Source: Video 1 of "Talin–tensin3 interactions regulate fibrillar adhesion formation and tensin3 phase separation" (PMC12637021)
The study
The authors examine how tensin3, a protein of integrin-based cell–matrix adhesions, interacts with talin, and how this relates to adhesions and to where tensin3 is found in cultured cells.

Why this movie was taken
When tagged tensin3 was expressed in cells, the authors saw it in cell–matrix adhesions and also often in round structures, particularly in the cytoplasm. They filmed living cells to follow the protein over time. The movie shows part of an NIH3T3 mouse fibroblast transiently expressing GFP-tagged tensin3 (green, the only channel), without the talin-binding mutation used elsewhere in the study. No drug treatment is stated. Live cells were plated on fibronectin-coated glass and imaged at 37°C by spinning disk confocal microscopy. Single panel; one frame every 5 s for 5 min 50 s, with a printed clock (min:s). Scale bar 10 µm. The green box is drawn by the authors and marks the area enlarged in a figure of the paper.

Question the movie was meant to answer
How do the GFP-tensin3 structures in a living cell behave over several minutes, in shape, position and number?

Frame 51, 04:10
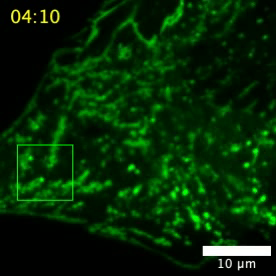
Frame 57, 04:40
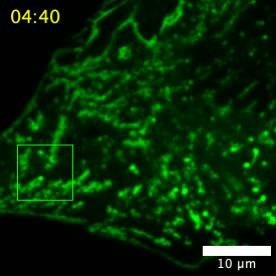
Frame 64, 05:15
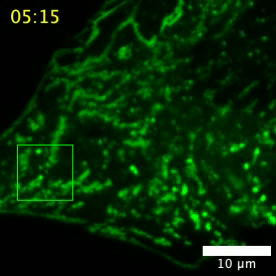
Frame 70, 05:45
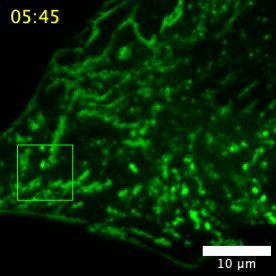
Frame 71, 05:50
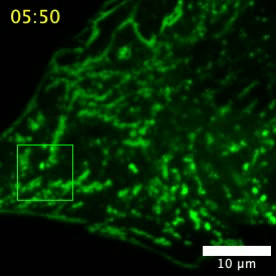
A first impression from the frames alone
A string of small tensin3 dots spans two adhesion ends just before a body crosses the same gap. Seen: from about 04:20 a small dot stands out from the streak's inner end. By about 05:00-05:15 dim material stretches from there toward the lower adhesion and breaks into dots. At 05:15-05:25 the compact spot on the lower adhesion tip detaches, crosses about 1.6 µm through this gap, and stops at the streak end by 05:35-05:40. The string is then no longer distinct and the arriving body looks brighter. Inference: the string may mark a physical link, such as a membrane tubule, actin fibre or microtubule, that guided or pulled the body, or small dots that the body collected. Shedding from an adhesion tip followed by chance diffusion of an unrelated body is the simpler alternative. The order of events (string, detachment, crossing, loss of string) makes this more than random jostling, but it is one event.

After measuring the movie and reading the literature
Droplet from one adhesion meets another's fragments
In one event, faint dots do appear between two adhesions before a bright protein droplet crosses the gap, but they look more like small droplets coming off the second adhesion, one of which the bright droplet meets and may merge with, than like a track that guided it.

This is one event in one cell. Two things could not be tested: whether an unlabelled filament guided the body, and whether the two bodies fuse, because the movie ends ten seconds after contact.

What the first reader saw is real. The gap between the streak's inner end and the tip of the lower adhesion is dark for 50 frames (30.2 ± 2.0), then reads 44-52 in frames 58-65. Local contrast clears its earlier maximum in eight of the ten frames 56-65. The dots are visible, unmarked, in the authors' Fig. 6F.

The frames favour small bodies from the streak over a bridge. A dot at the streak end stands out from frame 53; a separate dot lies in the gap from frame 63. The bright body leaves the other adhesion after frame 64, pauses, and reaches that dot at frame 69. One elongated spot remains there, and a weaker dot stays by the streak.

The intensities support this only partly. Before the body leaves, a tight streak-end window loses about 2480 units while the gap gains about 2440; later the tip loses about 2980. Each exceeds that window's earlier fluctuation. But the core around the dot itself loses only about 414, hardly beyond its null, and a wider streak window ends within its null, partly because another body entered its top. My earlier statement that the losses account for 85-96% of the gain therefore does not prove transfer. Signal in the region holding both bodies stays near constant through contact (6138-6321 before, 5775-6653 after), which fits fusion or simple contact. Separate fits give a larger sum before contact in two of three frames.

A guiding link is not supported, though not excluded. The early string lies 0.3-0.9 µm beside the body's route. In Video 2 a continuous rise preceded 3 of 16 testable moves, the same fraction as on rotated paths; mean rises were commoner (12 of 16), which leaves some room for a pre-signal. Signal between the bodies exceeds modelled blur clearly in one frame. Dim passing dots are common: 49 excursions against three fast moves.

The source paper uses this event to show release from an adhesion and another movie to show fusion. Budding and coalescence are known for p130Cas droplets in the same cell type, and fusion and splitting for tensin1. What remains is a modest addition: in this one event the released body meets, and may merge with, material near a second adhesion. Fast two-colour, multi-plane imaging of many events would decide.

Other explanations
1. Guiding or pulling link (microtubule, actin fibre, tubule): about 12%. For: order of events, a fast move after minutes at rest, and brief signal between the bodies in frame 67. Mean rises before moves in Video 2 (12 of 16) are compatible. Against: early string 0.3-0.9 µm off the body's route; route signal before departure +4.9, the 83rd percentile of rotated paths; source spheres negative for WGA, EEA1 and LAMP1. An unlabelled filament was not tested.
2. Dots released or passing by chance, with contact but no fusion: about 23%. For: 49 dim excursions of at least 5 frames near bright structures, 3 fast moves; small core loss and a residual dot at (47-48,165). Against: body stops at the dot and one peak remains.
3. Focus change or compression: about 5%. Against: low drift, ordered local changes beyond temporal nulls, dots in Fig. 6F. A local vertical movement bringing dots into the plane is not excluded.
4. A tensin3 neck in frame 67 that draws the bodies together: compatible with the leading reading, 1 frame only.

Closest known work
Nearest: PMC12637021 (source, opened in passages): same event shown as release of one body; fusion reported from another movie. Left over: the faint dots from the second adhesion and the meeting.
PMC12201949 (opened, passages): p130Cas droplets emerge from focal adhesions in NIH3T3 cells (Video 1), coalesce (Video 2) and merge back into an adhesion (Video 3). Different protein; joining of droplets from two adhesions not found in passages read.
PMC13396368 (opened, passages): tensin1 condensates fuse, split and form during adhesion disassembly in U2OS; those near adhesions barely move. No string or two-donor account in passages read.
PMC11166923 (abstract only): talin/vinculin phase separation in vitro.

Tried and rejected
Strings before crossings against rotated paths: no excess of continuous rise in Video 2, but the test also fails to pick out our visible event, so the negative is weak. Tail from body to lower adhesion in frames 66-67: mostly blur. Claim that losses equal 85-96% of the gain: withdrawn as evidence of transfer, because it depends on the streak window. Random-window SD supplemented by temporal and joint-position nulls. Searches for tethers or filament transport of adhesion condensates gave no match.

